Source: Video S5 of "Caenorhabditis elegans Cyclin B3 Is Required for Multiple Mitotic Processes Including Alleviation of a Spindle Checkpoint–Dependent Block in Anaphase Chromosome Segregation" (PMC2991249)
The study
The authors feed worms bacteria making double-stranded RNA to deplete cyclin B3 (CYB-3), alone or with other proteins, and film embryos to test what CYB-3 does in cell division.

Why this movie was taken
It is the control for the RNAi movies of the first embryonic division. The one-cell embryo comes from an OD57 hermaphrodite fed control bacteria (empty RNAi vector L4440). mCherry::histone H2B (red) marks chromosomes; GFP::α-tubulin (green) marks microtubules, including the spindle. Single panel, two-colour composite, spinning disk confocal, 60x lens, embryo cut from the mother and mounted on an agarose pad. Images were taken every 30 s with 1 µm Z-sections; the printed clock runs from 0 to about 812 s over 28 frames. "Z = 43.00" is printed; whether each frame is one plane or a projection is not stated. There is no scale bar, and the orientation of the embryo is not stated for this movie.

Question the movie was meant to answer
How do the chromosomes and microtubules behave during the first mitosis of a control embryo, and how long does each stage take?

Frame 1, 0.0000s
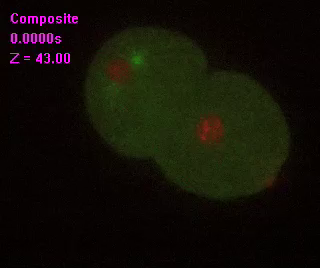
This one-cell C. elegans embryo is in early prophase, just before its two parental genomes meet. Each parent supplies a haploid pronucleus, and the sperm also brings the centrioles, which build two centrosomes. In this embryo, those centrosomes normally capture the maternal pronucleus with dynein's help, turn onto the long axis and become the poles of the first spindle. Cyclin-bound CDK1 drives condensation and spindle assembly, and cyclin destruction allows anaphase. This control sets the normal timing against which CYB-3 depletion will be judged.

The nucleus near one end is the sperm pronucleus, because tubulin is concentrated in a bright aster beside it, with a fainter, probably out-of-focus one on its other side. The centrosomes have therefore already separated. The other nucleus, without asters, is the maternal pronucleus, apparently on its way toward its partner. Its histone is patchy, so condensation has probably begun, while the sperm chromatin still looks more even. A small histone spot at the far cortex is probably a polar body, making that end anterior and the sperm end posterior.

The deep waist is most likely the pseudocleavage furrow, a transient actomyosin constriction that accompanies polarization. It is not cytokinesis: no spindle lies across it, and the pronuclei have not yet met. Most tubulin is still diffuse in the cytoplasm.

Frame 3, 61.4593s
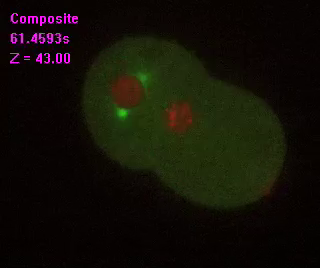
The maternal pronucleus is now being hauled toward the sperm pronucleus. It crept at first, then covered about one nuclear diameter in the last half minute, reaching the waist and more than halving the space between the two nuclei. This acceleration fits the fast phase known from other work, probably when microtubules from the sperm asters reach the maternal envelope and its dynein walks toward the centrosomes. The individual microtubules linking them are not resolved here.

The sperm pronucleus has moved a shorter way inward and looks larger, probably through nuclear import, though focus may contribute. Its two centrosomes now both show clearly on opposite sides, confirming their separation. The second one's brightening may reflect maturation as well as entry into the focal plane.

Maternal histone has gathered into clearer clumps, mostly near the nuclear edge, as condensation proceeds. Sperm histone remains smooth. Its chromatin may condense later, or may carry too little tagged histone for early clumps to show. The waist is becoming shallower without dividing the cell, supporting pseudocleavage.

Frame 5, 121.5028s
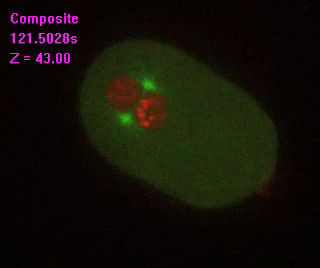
The pronuclei have met, completing the dynein-driven haul. The maternal pronucleus covered most of the remaining gap by 91 s and then stopped against its partner. They now sit side by side, still in the posterior half, with separate rounded outlines and confined histone signal, so there is no sign of envelope breakdown.

The two centrosomes have shifted toward the junction and now flank both pronuclei, probably because dynein on both envelopes pulls along their microtubules. Their asters show clearer radial fibres, consistent with stronger nucleation as they mature. The line between them still runs across the long axis, so centration and rotation lie ahead.

Maternal chromatin has condensed into bright clumps on the side facing the sperm pronucleus; whether contact causes that bias is unclear. Sperm histone is only beginning to look textured, although the unbound haze is equally strong in both nuclei. Sperm chromatin may therefore be less compact, or may have taken up less tagged histone. The waist has almost flattened without dividing the cell, confirming pseudocleavage as actomyosin contractility relaxes.

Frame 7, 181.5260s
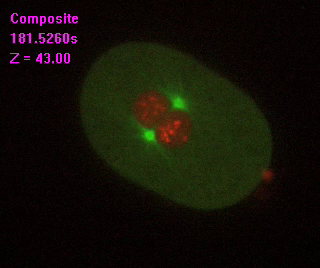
The joined pronuclei and their two centrosomes are now centring as one unit, moving from the posterior half almost to the middle of the embryo. They cover about two-thirds of the remaining distance, faster in the second half minute than in the first. In other work, this movement depends on dynein pulling on the asters' microtubules, probably including dynein anchored on cytoplasmic organelles; longer microtubules on the anterior side would then pull harder. The asters have brightened and their fibres reach further, which fits that model without testing it.

Rotation has barely begun: the line between the centrosomes still lies nearly across the long axis.

Sperm chromatin has now condensed into distinct spots, while the maternal chromatin forms short, thicker and brighter clumps. Part of that brightness is probably extra tagged histone, so it does not by itself show that the maternal set is ahead. The maternal clumps are now spread more widely, so their earlier bias toward the partner was not fixed. Both pronuclei remain round with histone confined, so prophase continues. The pseudocleavage furrow has relaxed.

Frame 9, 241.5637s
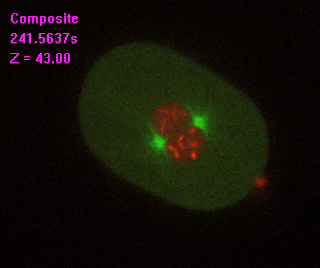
The centrosome-pronuclear complex has finished centring, or nearly so, and is now clearly rotating. The line between the centrosomes has turned about 20° toward the long axis, at a fairly steady pace, leaving most of the turn still to go. The pronuclei swing by a similar angle, so the whole complex turns together. In other work, dynein pulling on astral microtubules drives this rotation, helped by polarity cues and the elongated cell shape. The turn will set the first spindle along the anterior-posterior axis, so that division can separate the polarized cytoplasm.

Sperm chromatin has changed from spots into thin threads, while maternal chromatin forms separate, thicker and brighter rods, so both genomes are resolving into individual chromosomes. Condensin, acting under CDK1, probably drives this compaction. The sperm set looks less advanced, but a sister control embryo with a GFP-tagged histone shows both sets condensing together with equal brightness. Less tagged histone on sperm chromatin could therefore explain much of the difference here. Both pronuclei still hold a diffuse histone haze and exclude tubulin, so their envelopes remain largely intact and the embryo is in late prophase.

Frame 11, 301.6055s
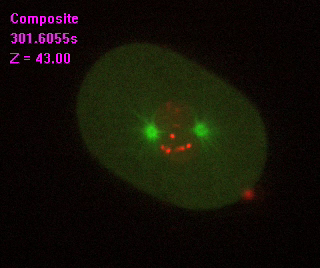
The pronuclear envelopes have become permeable, taking the embryo from late prophase into prometaphase. Both pronuclei still held a strong histone haze and excluded tubulin at 271.6 s. By 301.6 s most of the haze has gone from both, and tubulin fills their interiors to about the cytoplasmic level. Free histone has probably leaked out as tubulin entered, after CDK1 and other mitotic kinases opened the pores and loosened the lamina. Rounded outlines persist, consistent with envelope remnants, which last well into mitosis in this embryo.

Microtubules can now reach the chromosomes, though only hints of inward fibres show. The maternal chromosomes have shortened into compact bodies, several in an arc running roughly from pole to pole. This is therefore not a metaphase plate. Few sperm chromosomes show, and faintly, probably because some lie out of focus and they carry less tagged histone.

The asters are brighter, suggesting continued centrosome maturation. Their line has turned about another 25°, somewhat faster in the first half minute, leaving roughly 33° to go, so nuclear breakdown precedes completed rotation here.

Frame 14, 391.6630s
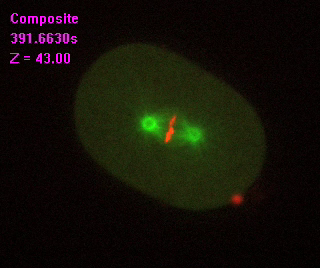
The embryo has built its first spindle and brought both parental chromosome sets to metaphase, about 90 s after the envelopes became permeable. At 331.6 s the pronuclear outlines had shrunk and the two sets were still apart, maternal bodies clustered and sperm chromosomes in a faint arc. Tubulin had by then become denser inside the nuclear space than outside it, as known from other work in this embryo, where the build-up depends on Ran (PMC9273622). By 361.6 s microtubules bridged poles and chromosomes, and a bent plate had formed, with sperm-side stragglers. By 391.7 s it was thin, straight and nearly perpendicular to the spindle axis. Kinetochores, which run along each holocentric chromosome, probably align them by capturing microtubules from both poles, helped by motors.

The plate is continuous, but its two slightly offset segments probably still reflect parental origin, the sperm side being dimmer. The poles now appear as tubulin rings, fitting microtubules surrounding enlarged pericentriolar material. They drew together by nearly a fifth over the first minute, as the shrinking pronuclei stopped holding them apart, then stayed put. No sister chromatids have separated, so anaphase has not begun.

Rotation slowed, adding about 17°, half of it in the first half minute, and leaving the spindle still about 15° off the long axis.

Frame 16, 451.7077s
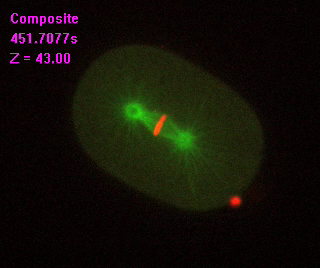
The embryo holds its chromosomes at metaphase while it pulls the spindle off centre, toward the posterior. The plate was midway along the embryo and now lies about 4-5% of embryo length behind that point. The posterior pole travels furthest, while the anterior pole mostly swings sideways, so the spindle lengthens by about a quarter, more in the first half minute. In other work, GPR-1/2 and LIN-5 anchor dynein at the cortex, and stronger pulling at the posterior displaces the spindle, preparing an unequal division. Astral fibres reaching farther from both poles, one bundle almost to the anterior-side cortex, fit such cortical contact without showing the force.

Rotation adds about 15° and is now essentially complete, with the spindle within a few degrees of the long axis.

The plate's two offset segments have merged into one shorter, even bar, so parental sets are no longer distinguishable. Sisters remain unseparated at least 60 s after alignment, so separase is probably still restrained; the early lengthening is not anaphase.

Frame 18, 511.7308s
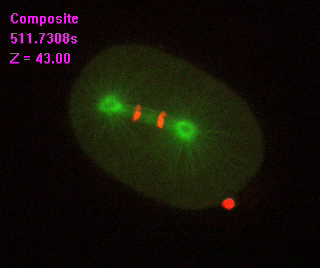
The embryo has entered anaphase: the sister chromatids have separated into two parallel histone bars. They split between 451.7 and 481.7 s, 60-90 s after the plate first looked straight. APC/C has probably triggered cyclin B and securin destruction, freeing separase to cut cohesin.

The poles carry the sisters apart. The spindle lengthens by a little over 40%, faster in the first half minute, while chromosome-to-pole distance shrinks only slightly early and then holds. This is mostly anaphase B, as known from other work in this embryo, where cortical dynein pulls the asters. Sparse microtubules now span the gap between sisters, forming the central spindle.

The spindle's middle shifts to about 10% of embryo length behind the embryo's midpoint. The posterior pole first moves rearward, then swings sideways as the anterior pole drifts the opposite way, tilting the spindle about 11° back off the long axis. This is probably anaphase rocking, though sampling is coarse. The tubulin rings broaden, fitting pericentriolar material being stretched. No cleavage furrow shows yet.

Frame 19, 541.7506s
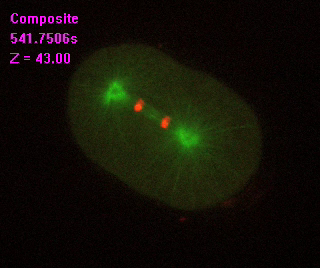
The embryo is in late anaphase and has begun cytokinesis. A shallow furrow dents one flank and the opposite flank has flattened slightly, both level with the gap between the sister chromatids. In other work, the asters and central spindle direct RhoA to drive actomyosin contraction there. Because the spindle is off centre, this plane lies toward the posterior, predicting a larger anterior AB cell and a smaller P1.

Anaphase B continues but slows: the spindle lengthens by another 11% or so and the sisters move about 25% farther apart, while chromosome-to-pole distance changes little. The central spindle has narrowed, with a clearer fibre, probably as SPD-1 and centralspindlin bundle overlapping microtubules. The sister sets are shorter and thicker.

The spindle swings back about 13°, nearly onto the long axis, supporting rocking. The posterior tubulin ring becomes triangular and the anterior one irregular, fitting cortical pulling on softening pericentriolar material. Anterior astral fibres nearly reach the cortex.

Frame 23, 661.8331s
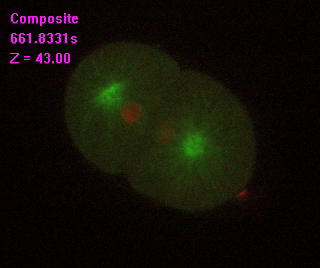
The embryo has left mitosis and entered telophase: each sister set has become a round nucleus. The sets were compact until 571.8 s, loosened at 601.8 s, and formed smooth, dimmer spheres by 631.8 s, about 150-180 s after sister separation. Falling CDK1 activity and phosphatases probably allow chromatin to decondense and envelopes to reseal; continued swelling of the posterior nucleus fits import. The anterior one's extra dimming at 661.8 s is probably loss of focus.

Anaphase B added about 17% to spindle length, then stopped by 631.8 s, and rocking has died away. The furrow now indents both flanks, about 44% of embryo length from the posterior end, fitting a larger AB and smaller P1. The central spindle thinned to one main bundle by 601.8 s, faded to faint strands by 631.8 s and is now barely detectable, probably compacted and disassembling or out of focus. Without a membrane marker, complete separation cannot be confirmed.

The posterior centrosome has flattened into a bar across the spindle axis while the anterior one stays compact. In other work the posterior pericentriolar material likewise stretches along the embryo's short axis while the anterior deforms evenly, and the stretch relaxes when microtubules are removed (PMC5829501), which fits stronger posterior cortical pulling.

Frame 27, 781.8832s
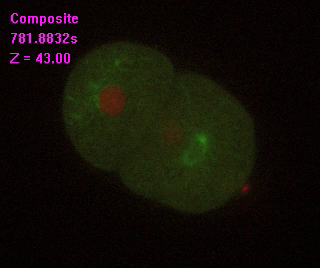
The daughters are leaving telophase for interphase, dismantling their mitotic centrosomes as the nuclei rebuild. The posterior bar breaks into clumps by 691.8 s, and these disperse toward the cortex by 751.9 s. The anterior centrosome stays compact until about 721.8 s, then opens into a fading loop with one bright end, so it lags by roughly a minute. Astral fibres largely disappear while cytoplasmic tubulin does not dim, arguing against bleaching. In other work, falling PLK-1 activity and phosphatases weaken pericentriolar material, and dynein-driven cortical pulling, stronger posteriorly, tears it apart. The bright end, and a spot near the posterior cell's flank, could be new centrosomes or leftover fragments; no centriole marker tells them apart.

The posterior nucleus widens by about a third, mostly after 721.8 s, consistent with import, and moves away from the furrow toward its dispersing centrosome. The anterior nucleus remains too faint, probably out of focus, to measure.

The furrow notches barely change, so complete separation remains unconfirmed.

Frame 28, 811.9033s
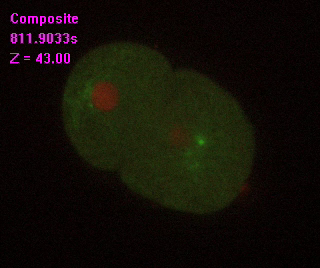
The two daughters are settling into interphase, and their nuclei move apart toward what remains of the mitotic centrosomes. The posterior (P1) nucleus travels about 4% of embryo length toward the rear cortex without swelling further; the still-faint anterior (AB) nucleus closes part of the gap to its bright tubulin spot. Dynein on the envelopes, with ZYG-12 tethering centrosomes, probably draws them together.

In AB, the loop has nearly dispersed while its bright end has rounded into a compact focus. That favours a surviving centrosome over a fragment, though without a centriole marker this is unproven. P1's flank spot has gone, weakening its case as a centrosome, although it may have left focus. A small new spot touching P1's nucleus is another candidate.

Neither nucleus shows recondensing chromatin, so the next mitosis has not visibly begun. For this control, envelope permeabilization to sister separation took roughly 150-210 s, the baseline for judging CYB-3 depletion.

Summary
Dynein, centrosomal microtubules and the CDK1 cycle combine two parental genomes on one spindle, then divide them unequally; the movie shows their outputs, not the molecules. The maternal pronucleus crossed the pseudocleavage waist and met the sperm pronucleus by 91-121 s. The pair and its two centrosomes centred by about 242 s while chromatin condensed, and had already begun turning toward the long axis. The envelopes became permeable between 272 and 302 s, tubulin built up in the nuclear space, microtubules reached the chromosomes, and one straight metaphase plate formed by 392 s. Probably under stronger posterior cortical pulling, the spindle shifted rearward and came into line with the long axis by 452 s, before sisters separated at 452-482 s. Anaphase was mainly pole separation, with rocking. A furrow appeared by 542 s, posterior to the middle, predicting a larger AB and smaller P1. Round nuclei formed by 632 s, then the mitotic centrosomes dispersed, posterior first. By 812 s the daughters were entering interphase, with completion of cytokinesis unconfirmed.

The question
The movie answers clearly for the order of events and partly for timing. Chromosomes condense by 242 s, align by 392 s and separate evenly without visible lagging chromatin (482-542 s). Microtubules form asters, a bipolar spindle and a central spindle, then disassemble. Envelope permeabilization (272-302 s) to a straight plate (362-392 s) took roughly 60-120 s, the plate to sister separation (452-482 s) 60-120 s, and sister separation to round nuclei (602-632 s) about 120-180 s. Permeabilization to separation was 150-210 s. Prophase began before filming, so its length is unknown. One embryo sampled every 30 s gives no variability and cannot itself show what CYB-3 does.

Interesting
1. Sperm chromatin looked later to condense than maternal chromatin (0-242 s), but a true lag is doubtful. The sperm chromosomes were still dimmer on the finished plate (392 s), and two other control embryos with mCherry histone show the same dim sperm set, whereas one with GFP histone shows both sets equally bright and condensing together. Less mCherry histone on sperm chromatin is the likelier cause; why it loads less is unknown. Full Z-stacks with a condensin reporter, plus matings that bring tagged histone in through the sperm, would test this.

2. Rotation was unfinished at permeabilization, with roughly 33° left at 302 s, and continued into metaphase. A second control embryo of this study, also mounted for filming, was about 60° off just after permeabilization and still aligned by metaphase, so late rotation is probably ordinary in this preparation. Pad compression may slow it, or rotation and mitotic entry may be timed independently. Comparing compressed with uncompressed embryos and partial dynein depletion would test this.

3. The posterior centrosome flattened and fragmented about a minute before the anterior one (662-752 s), while AB kept a compact focus. In other embryos posterior pericentriolar material also disassembles faster; losing GPR-1/2 slows only the posterior one, and modestly, while losing the PP2A subunit SUR-6 slows both (PMC5829501). Pulling therefore probably explains part of the asymmetry, added to a phosphatase-driven loss on both sides. Centriole and SPD-5 markers would show whether AB's compact focus is a surviving centrosome.

